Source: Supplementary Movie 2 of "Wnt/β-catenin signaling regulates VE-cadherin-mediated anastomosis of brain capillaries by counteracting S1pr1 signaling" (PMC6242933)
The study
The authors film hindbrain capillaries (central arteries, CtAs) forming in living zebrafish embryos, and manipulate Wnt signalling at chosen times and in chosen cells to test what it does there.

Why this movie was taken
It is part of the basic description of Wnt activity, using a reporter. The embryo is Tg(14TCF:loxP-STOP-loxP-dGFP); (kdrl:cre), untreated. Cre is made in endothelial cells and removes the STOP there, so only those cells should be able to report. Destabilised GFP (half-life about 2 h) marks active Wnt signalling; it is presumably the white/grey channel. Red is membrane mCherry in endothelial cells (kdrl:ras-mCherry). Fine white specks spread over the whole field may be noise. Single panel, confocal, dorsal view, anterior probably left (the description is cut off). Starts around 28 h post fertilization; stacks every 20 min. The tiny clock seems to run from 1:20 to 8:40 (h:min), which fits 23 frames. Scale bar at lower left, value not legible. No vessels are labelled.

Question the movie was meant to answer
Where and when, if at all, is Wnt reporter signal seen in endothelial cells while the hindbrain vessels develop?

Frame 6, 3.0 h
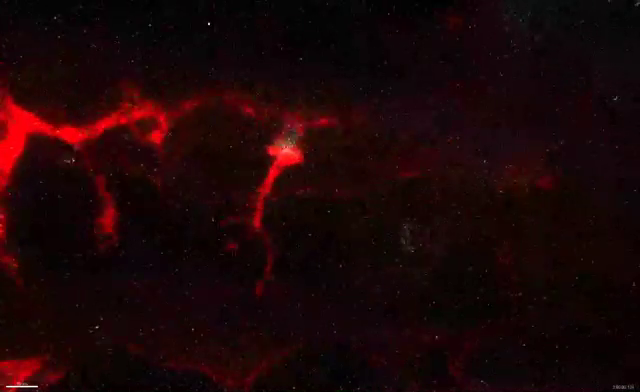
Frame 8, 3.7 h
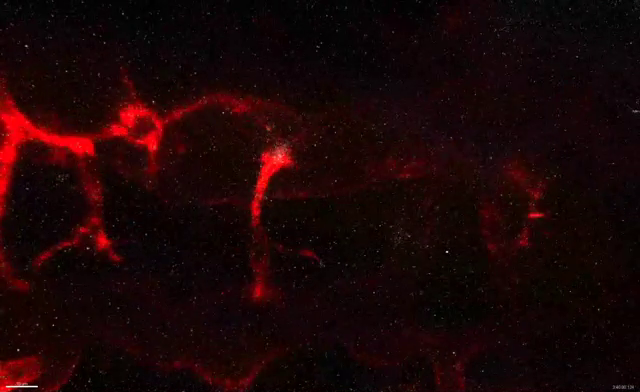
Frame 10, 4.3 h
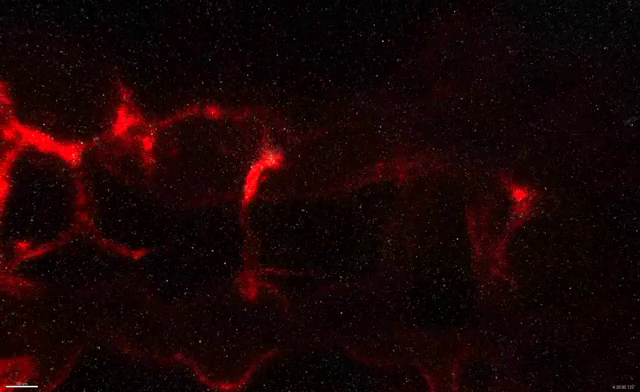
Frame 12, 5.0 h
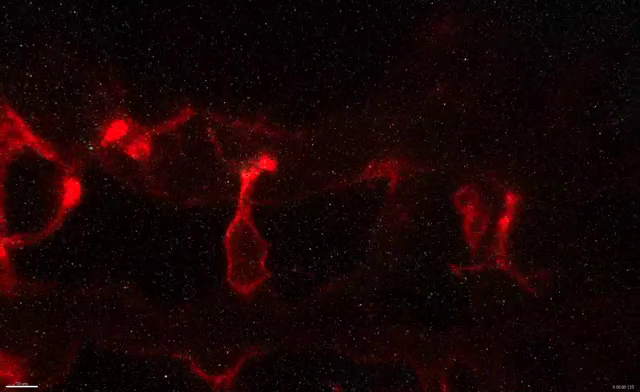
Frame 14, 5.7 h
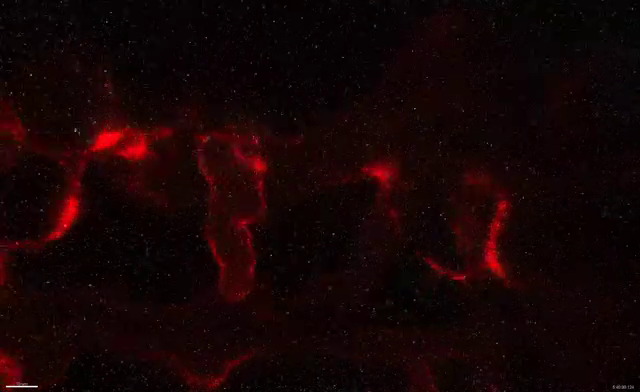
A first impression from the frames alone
The lumen-like chamber opens first at the tip end, away from the parent vessel. Frames: at 4.3 h the inner part is a strand. At 4.7-5.0 h an mCherry-outlined chamber sits at the inner end, while a narrow bright neck still separates it from the channel. By 5.3 h the neck has opened into two walls down to the base. Inference: inflation simply pushed in from the parent vessel would be expected to open the base first, so a separate inner compartment (intracellular vacuole, extracellular pocket between cells, or large endothelial bleb) may form and then fuse with the base. A very thin channel through the neck could also conduct pressure unseen.

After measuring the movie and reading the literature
Brain vessel sprout hollows first at its tip
In one growing zebrafish brain capillary, a hollow chamber shows at the far end one to two frames (20 to 40 minutes) before the stalk near its parent vein visibly opens; why is untested.

The cause of what is described here could not be tested: the movies have no dye in the blood and this one has no junction or apical marker. What is left is an order of events.

A brain capillary that sprouts from a vein must become hollow before it carries blood. In this one sprout the far end hollows first. At 4.3 h the inner half is a thin strand; at 4.7 and 5.0 h it is a chamber 34 then 40 px across, while the stalk near the parent vein is a single line of 10-12 px; at 5.3 h the stalk is 53 px wide. The first reader's observation holds. Two cautions: double lines at 3.7-4.0 h suggest the inner part may have been partly hollow earlier, and the stalk is clipped and seen in projection, so a hair-thin passage may be hidden.

The inference of a separate compartment remains possible but is not needed. The tip overlies a midline band that I take to be the basilar artery, which these sprouts are known to join, and the paper's panel marks contact 1 h 40 min before the chamber. I favour opening from the contact end, by inflow or a contact pocket, at about 60%. Evidence against it: no opening into the artery is visible, and the inner end narrows from 42 to 29.5 px at 6.0-6.7 h while the stalk stays wide. Ballooning from the vein through a hidden neck remains at about 30%.

Counting with the main sprout, 4 of 5 scorable capillaries rooted on the vein opened far end first; one opened in its outer part first. Two side-branch tip bulbs sit on thin necks: in Movie 11 on a tip that looks free, and its neck then opened; in Movie 5 the neck never clearly opened and the bulb vanished. At least five other openings were too fast to order. Scoring was by eye and unblinded.

Supplementary Fig. 1d prints this event; the text I read does not comment on the order. The nearest work I opened describes luminal pockets at tip contacts in trunk vessels that later join the rest of the lumen. What is left as new is a small count in hindbrain capillaries. Dye plus a junction marker at 1-2 min intervals would decide the cause.

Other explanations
1. Pressure from the parent vein through an unseen thin neck lumen, ballooning the tip: about 30%. For: clipped neck; tip bulbs in Movies 5 and 11 on thin necks, some showing two lines; free tip in Movie 11. Against: single 8-13 px ridge at frames 11-12. Test needed: dye or unclipped sections; not available.
2. Isolated vacuole or bleb that later fuses with the base: about 7%. For: closed outline; the Movie 5 branch bulb that persisted with a thin neck and then vanished. Against: reaches 34 px within one interval with no smaller vesicles seen. Test needed: membrane/junction marker; not available.
3. Two strands or a flattened cell around tissue: about 3%. For: double peaks at frames 8-9. Against: interior 44-48 against about 10 outside, one continuous outline at frame 13.
4. Display, drift or splice artefact: under 1%.

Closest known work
Nearest: PMC11564304 (passages opened). In zebrafish DLAV anastomosis a luminal pocket forms at the tip-tip contact, expands and joins tip-stalk pockets; blood pressure or cell rearrangement completes the lumen. Same: contact-end lumen first, joined later. Differs: trunk vessel, with junction and apical markers.
PMC8380458 (passages opened): luminal pocket at the contact, later connected to the nascent vessel's lumen; angiography and markers separate pocket types. Trunk vessels.
PMC7603353 (passages opened): summarises pressure-driven transcellular invagination and inverse blebs, the inflow alternative.
PMC6242933 (source; passages, Fig. 2 and Supplementary Fig. 1 opened): same sprout pictured, order not described.
PMC11550478 (abstract opening only): lumen initiation from junctions.
Left as new: only the visible order in 4 of 5 scorable hindbrain CtAs; no mechanism. My searches cover titles and abstracts of open papers and did not return the classic anastomosis, inverse-blebbing or CtA-artery papers.

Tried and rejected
Scale bar conversion: 32 px bar, number not reliably legible, so pixels only. Neck lumen from profile shape: clipping and 8-13 px width prevent a test. First width script failed on an empty row and was rerun with a smaller window. Interior brightness as onset marker: rejected, already 36-38 at frames 9-10. Movie 7 as negative control: too few openings to score. A rule for all CtAs: rejected because of the Movie 5 counter-case. A claim that tip bulbs always join the base: rejected, the Movie 5 bulb vanished. Searches for the original anastomosis and CtA-artery papers missed them.

